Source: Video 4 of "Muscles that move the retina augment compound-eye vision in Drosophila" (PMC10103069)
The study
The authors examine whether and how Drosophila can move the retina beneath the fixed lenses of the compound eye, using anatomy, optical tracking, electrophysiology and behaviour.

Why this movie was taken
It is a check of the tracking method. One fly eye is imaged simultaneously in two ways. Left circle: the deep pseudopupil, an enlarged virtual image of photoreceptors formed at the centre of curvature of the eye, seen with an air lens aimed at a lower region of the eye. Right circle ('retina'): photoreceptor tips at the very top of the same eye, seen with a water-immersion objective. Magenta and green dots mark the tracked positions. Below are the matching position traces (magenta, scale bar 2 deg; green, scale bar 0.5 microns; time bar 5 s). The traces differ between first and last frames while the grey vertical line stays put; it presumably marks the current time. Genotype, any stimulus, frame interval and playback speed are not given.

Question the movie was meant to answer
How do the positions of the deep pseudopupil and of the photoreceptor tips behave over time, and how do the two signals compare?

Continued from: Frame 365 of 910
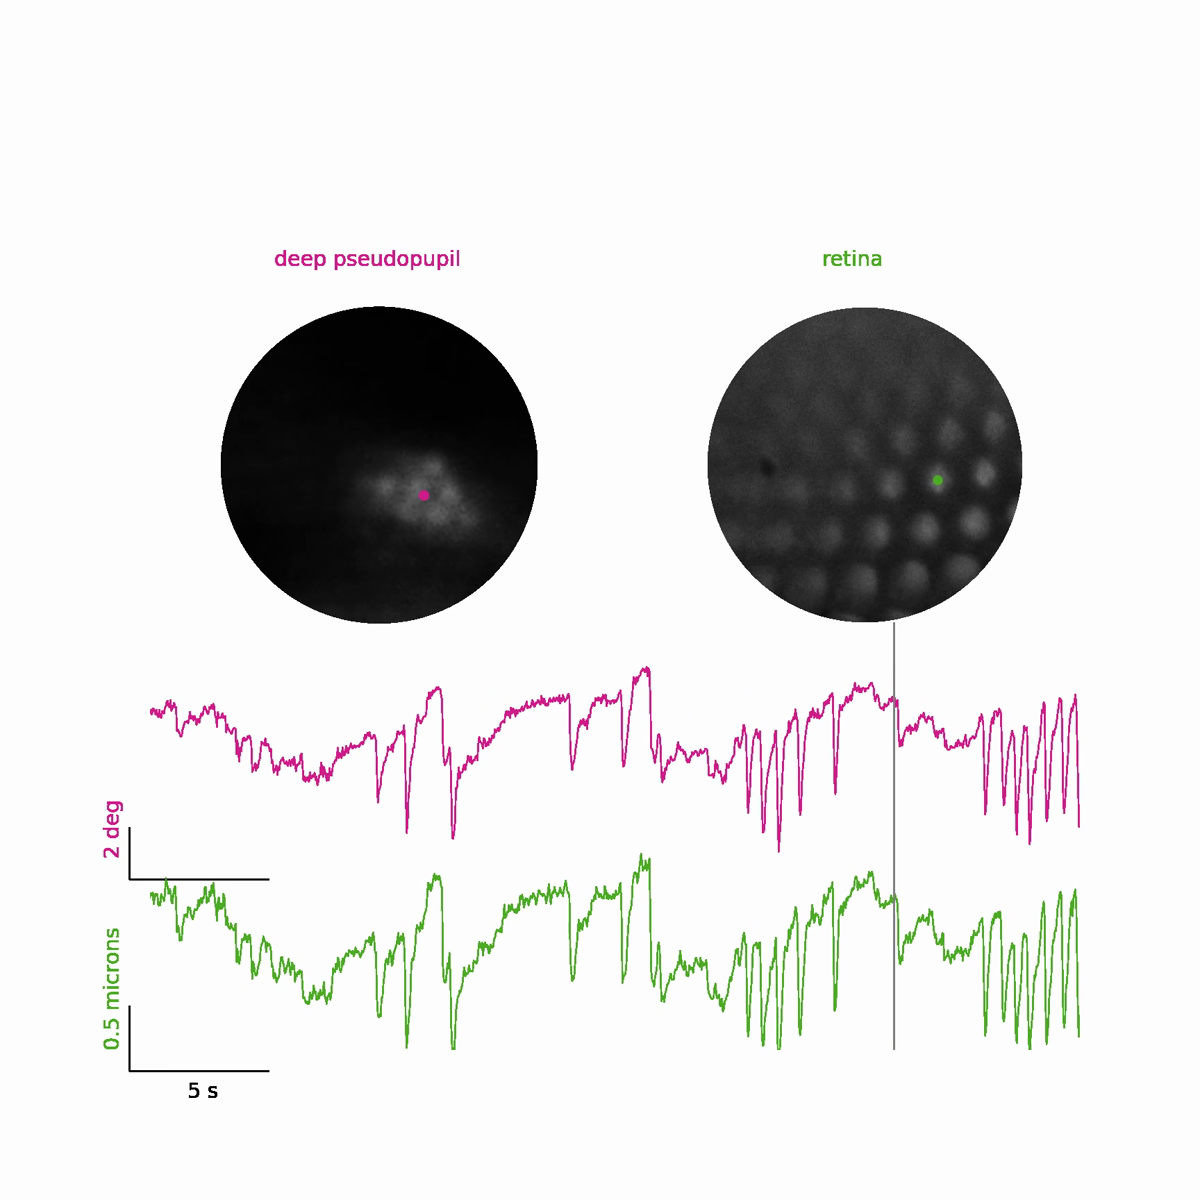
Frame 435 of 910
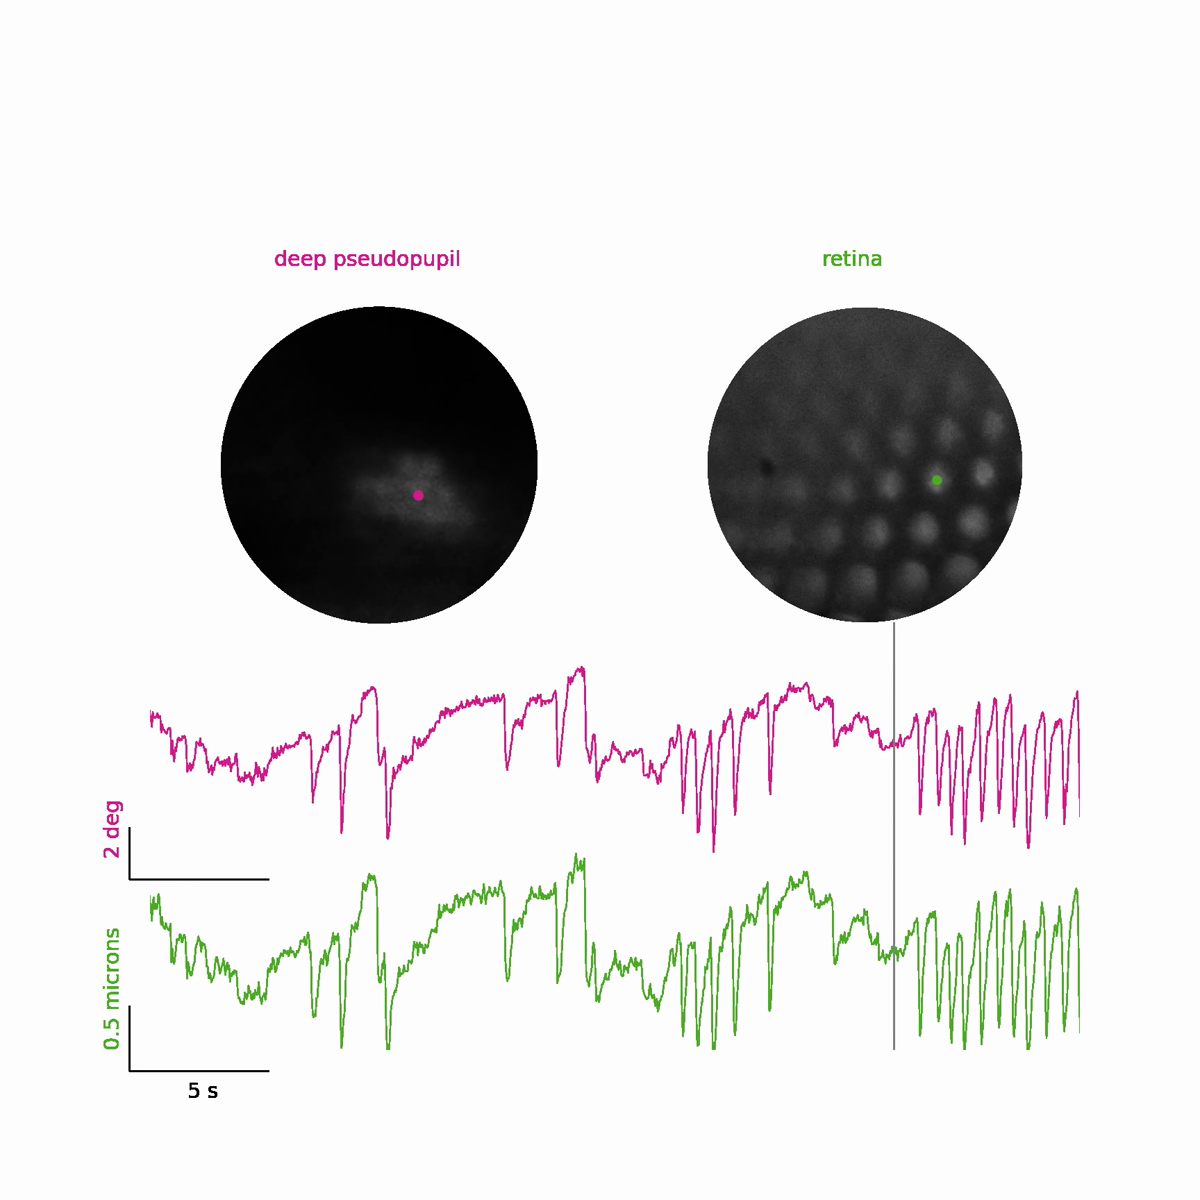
The retina has shifted its resting position back in the direction of the flicks without making another full flick. It stepped about 1.7 degrees (0.5 microns at the tips) within roughly 0.2 s, but lacked the usual fast recoil. It then crept back about 1 degree over the next 0.8 s and sagged again to slightly below the bottom of the step, where both tracked points now sit slightly displaced.

An abrupt step with slow, incomplete recovery suggests a small muscle pull combined with a change in sustained tone. Passive creep could explain the slow return, but not the second sag by itself. The 4.5 s or so since the last full flick fits a drive that waned, while tone kept changing.

Both eye regions share every phase. The step and the partial return give about 3.3 to 3.5 degrees per micron, only slightly below the earlier values, so the pseudopupil reports small, slow shifts of the tips nearly as it reports large flicks.

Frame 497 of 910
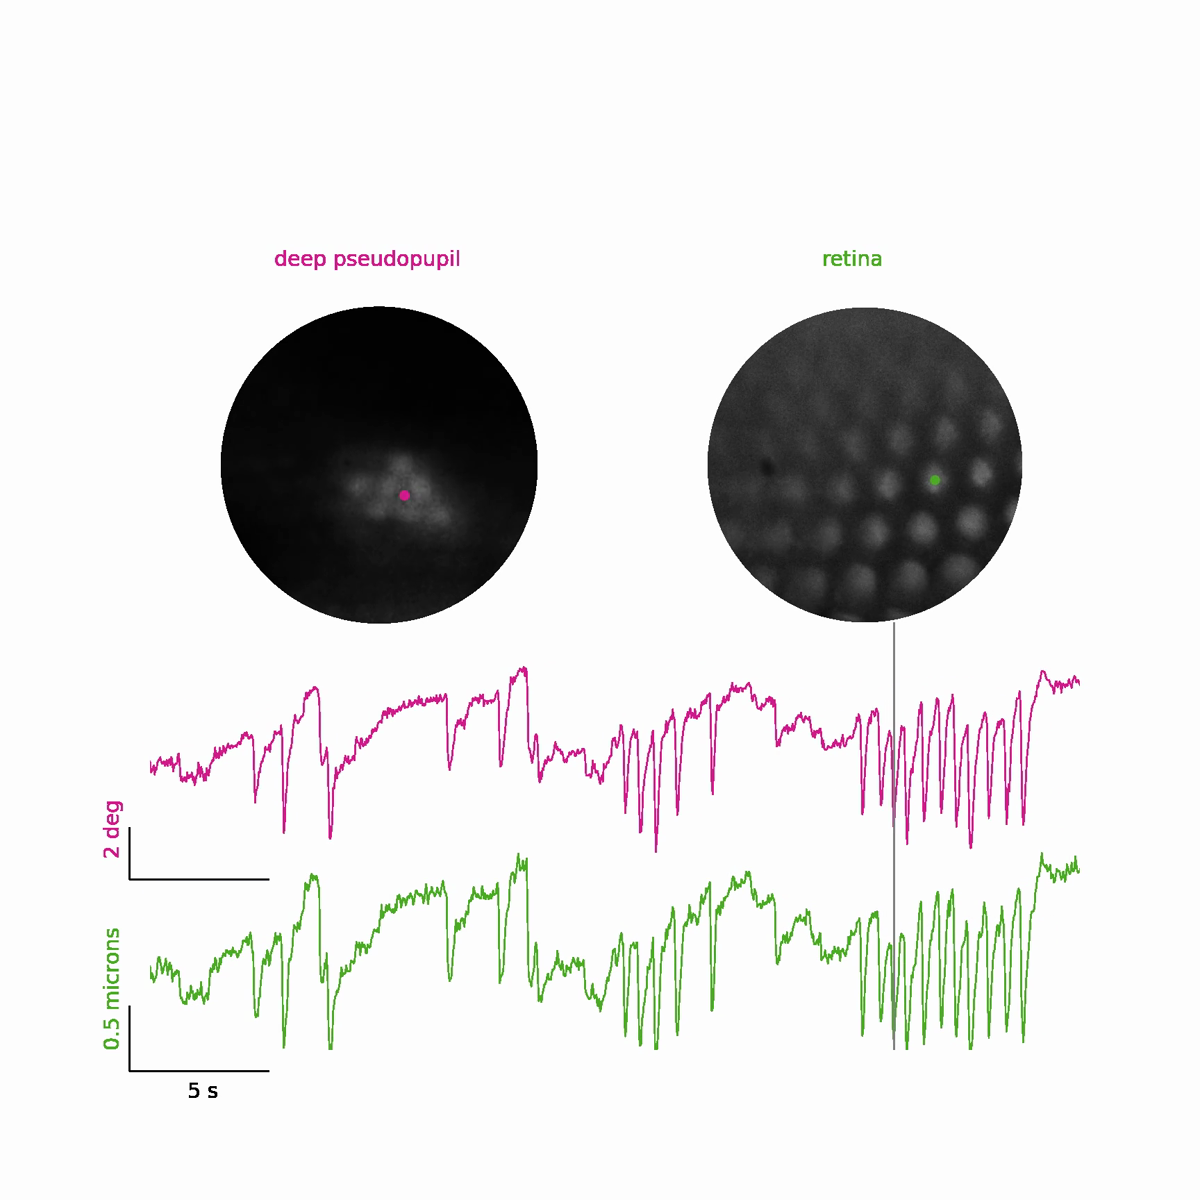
The retina has started a second burst of quick flicks, so the waning drive I described had only paused. After about 5.4 s without a full flick, it climbed about 1 degree over just under 1 s. It then flicked about 3.7 degrees twice. It regained its starting level after the first, within about 0.5 s, but after the second it stopped nearly 1 degree short before it was displaced again. It is now near the bottom of a third, roughly 4-degree flick, with the pseudopupil clearly displaced.

A climb opposite to the flicks also preceded the first burst, so tone may shift as a burst begins, through an opposing pull or release of the flicking muscle. The intervals have shortened from about 0.65 to 0.5 s, suggesting that the drive is building and that the next flick began before recovery was complete, although three flicks are few. The trigger remains unknown.

The tips moved about 0.85 to 0.9 microns in each of the first two flicks, giving 4.3 to 4.4 degrees per micron. The third, starting from a lower position, gives about 5.3 with a tip trough still inside the plot, much as in the first burst.

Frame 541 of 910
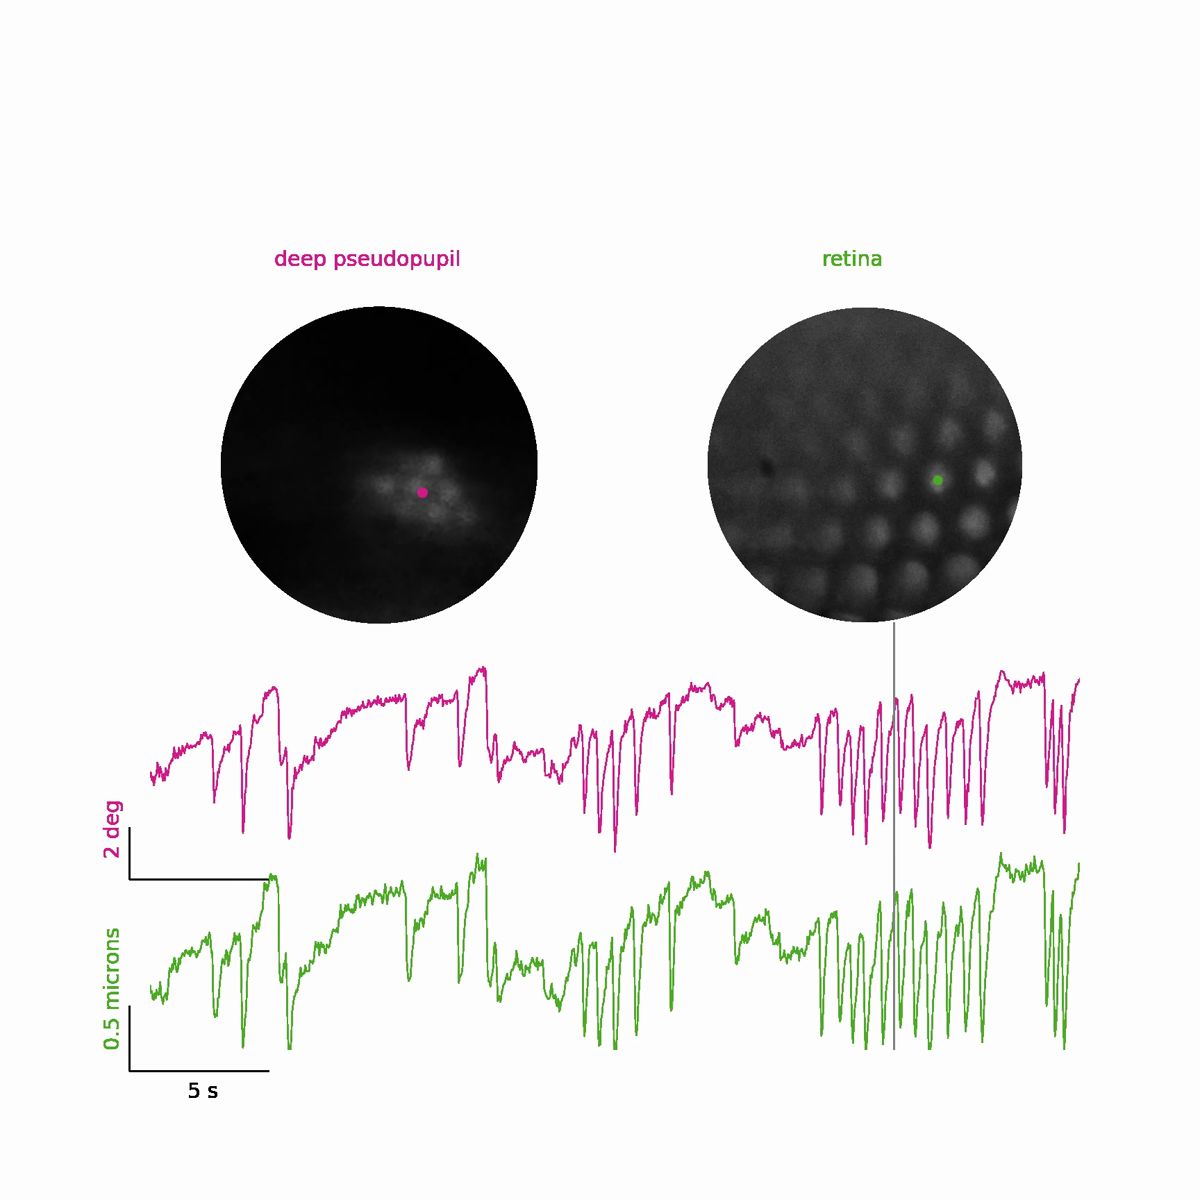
The retina is sustaining its second burst as a nearly rhythmic series of flicks and rebounds, and it now sits close to a recovered peak. It completed the third flick, then made two larger ones of about 4.5 degrees each, swinging back quickly every time; the pseudopupil has moved well away from its earlier trough position and the tips have shifted the same way.

Successive troughs fell about 0.45 and 0.6 s apart, so I was too quick to see a building drive: the rate has levelled near two per second. The last two recoveries reached about 1 degree beyond the one before them, repeating the climb seen in the first burst. Brief muscle activity is probably again riding on changing tone, although an active return by an opposing muscle is possible.

The fourth tip trough reaches the plot's limit, but the fifth moved about 1.07 microns, or 4.2 degrees per micron. The two eye regions therefore stay matched during rapid repetition.

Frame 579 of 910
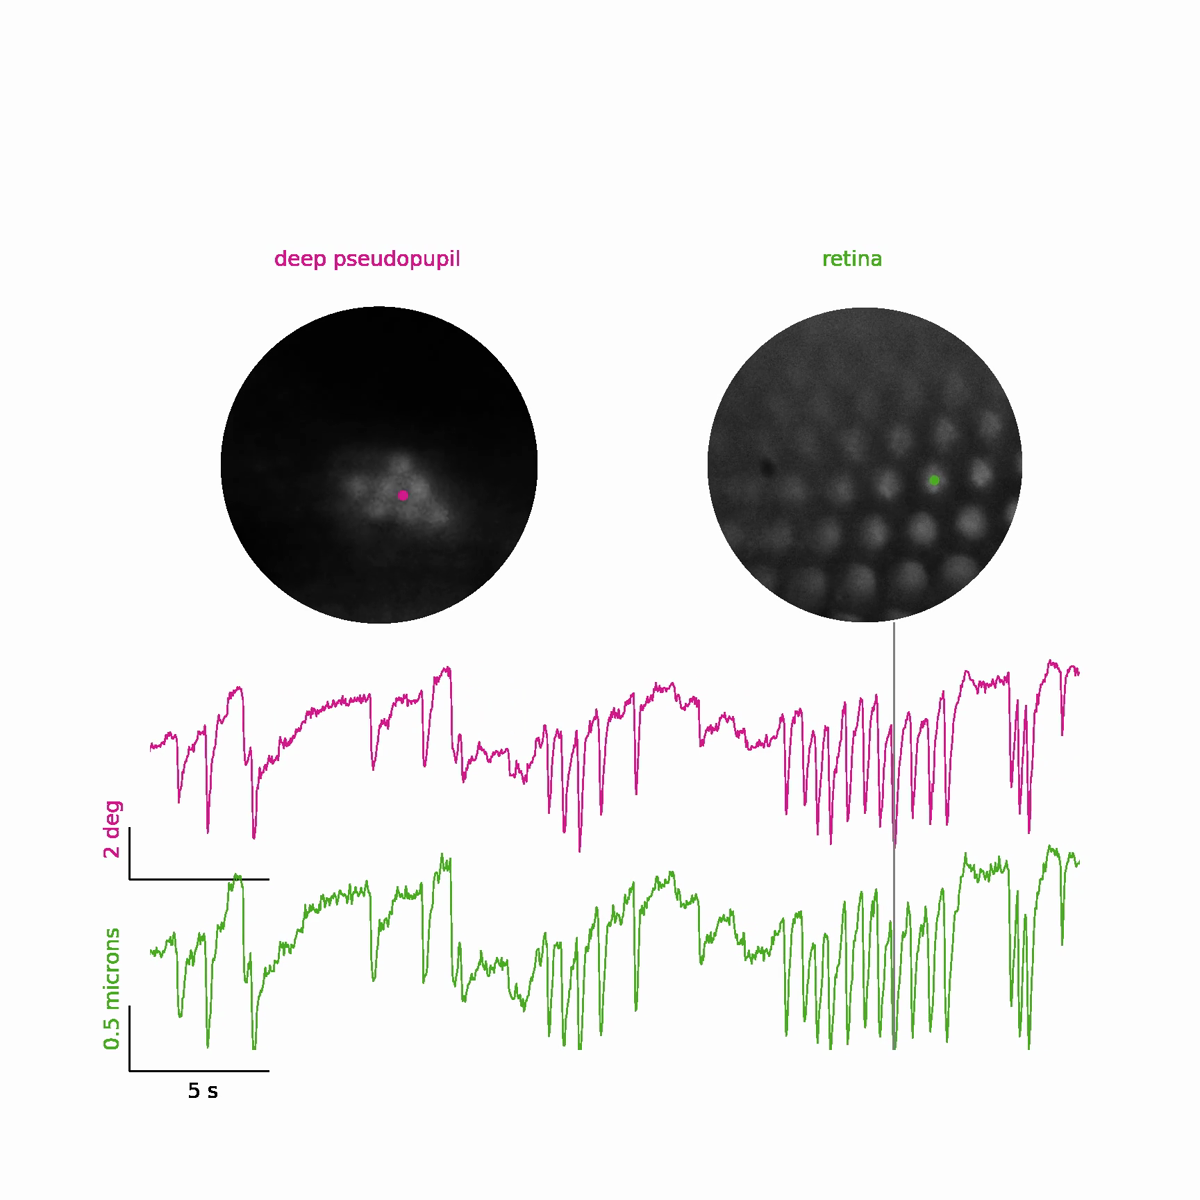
The retina kept up its rhythmic movement through three more flicks, and it now sits at the bottom of the third, marginally the deepest trough of this burst so far. The pseudopupil is clearly displaced and the tips have moved with it. The flicks measure about 4.4, 5 and 4.7 degrees, with troughs 0.5 to 0.65 s apart, so the rate near two per second holds.

The climb in recovered position has stopped. After the second of these flicks, the retina stopped about 1 degree short of its previous peak before being displaced again. That recovery came within one of the shorter intervals, so a new contraction may have started before the muscle fully relaxed. A shift of tone toward the flicking side would look similar.

The first two flicks moved the tips about 1.03 and 1.12 microns, giving 4.2 to 4.5 degrees per micron. The current tip trough reaches the plot's limit, so the match can be tested only for timing here.

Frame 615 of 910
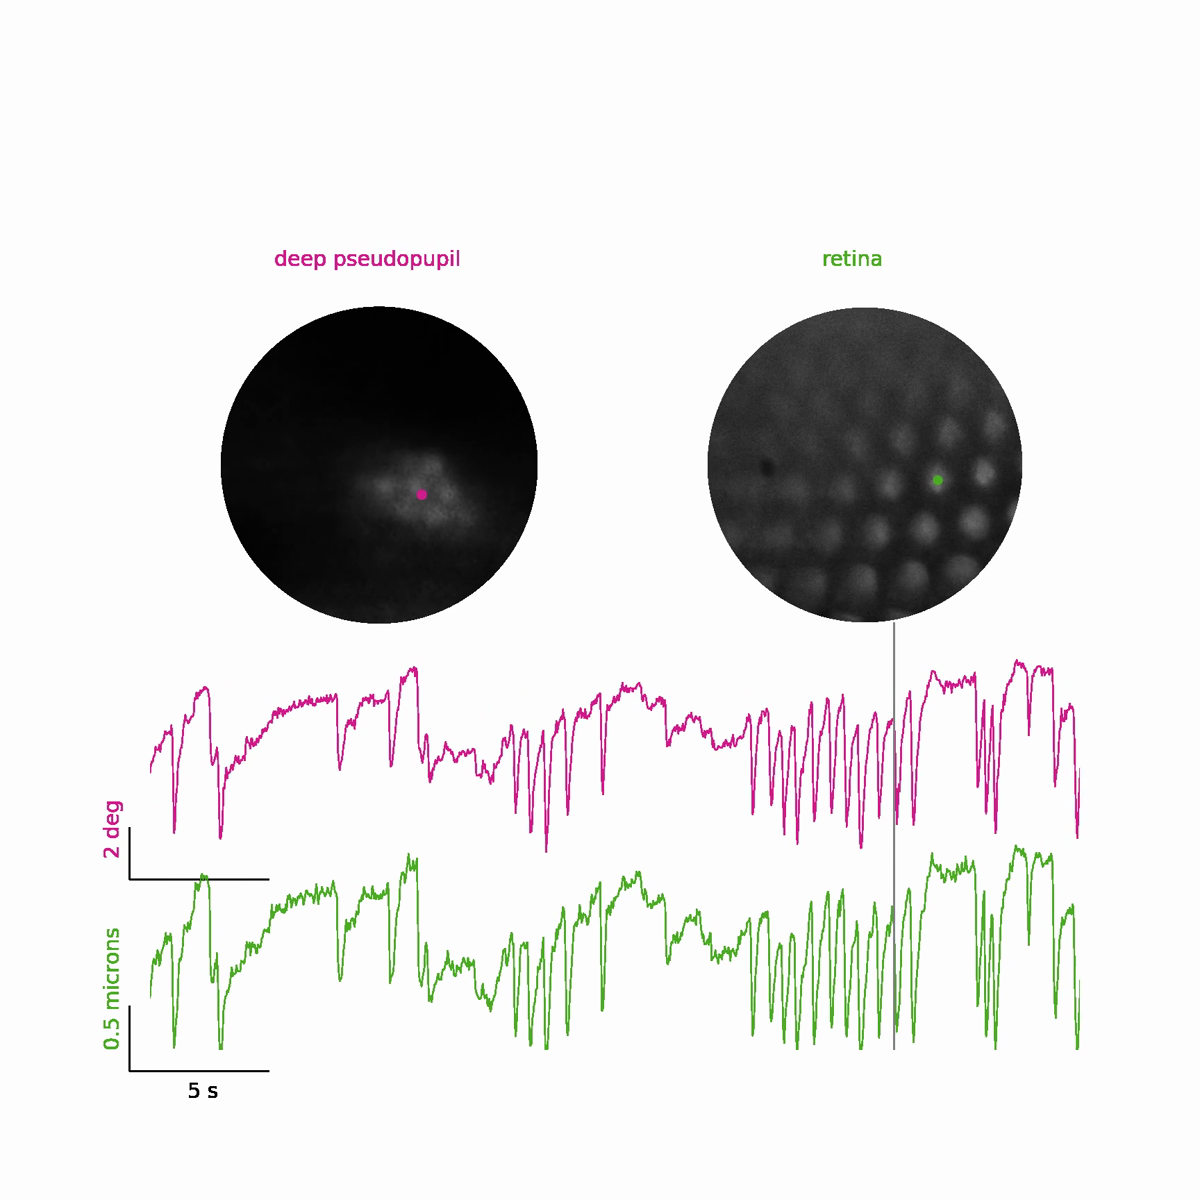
The retina is still flicking rhythmically, but its rebounds now level off below the highest peaks reached in the middle of the burst. It swung back about 5 degrees from the deep trough, made one more flick of roughly 4 degrees and recovered almost all of it. The pseudopupil and photoreceptor tips have just left that recovered level together as the next flick begins.

Successive troughs fell about 0.65 s apart, slightly longer than the last intervals, yet the two recoveries stopped about 0.7 and 0.9 degrees short of the earlier peak. The latest rise was fast, then nearly flat, so the recoil had largely finished. That weakens my suggestion that a new contraction merely arrived too early. A small shift of tone toward the flicking side is now more likely, although slow tissue creep could contribute.

The tips moved about 1.02 microns during the flick, giving roughly 4 degrees per micron, so both eye regions remain matched.

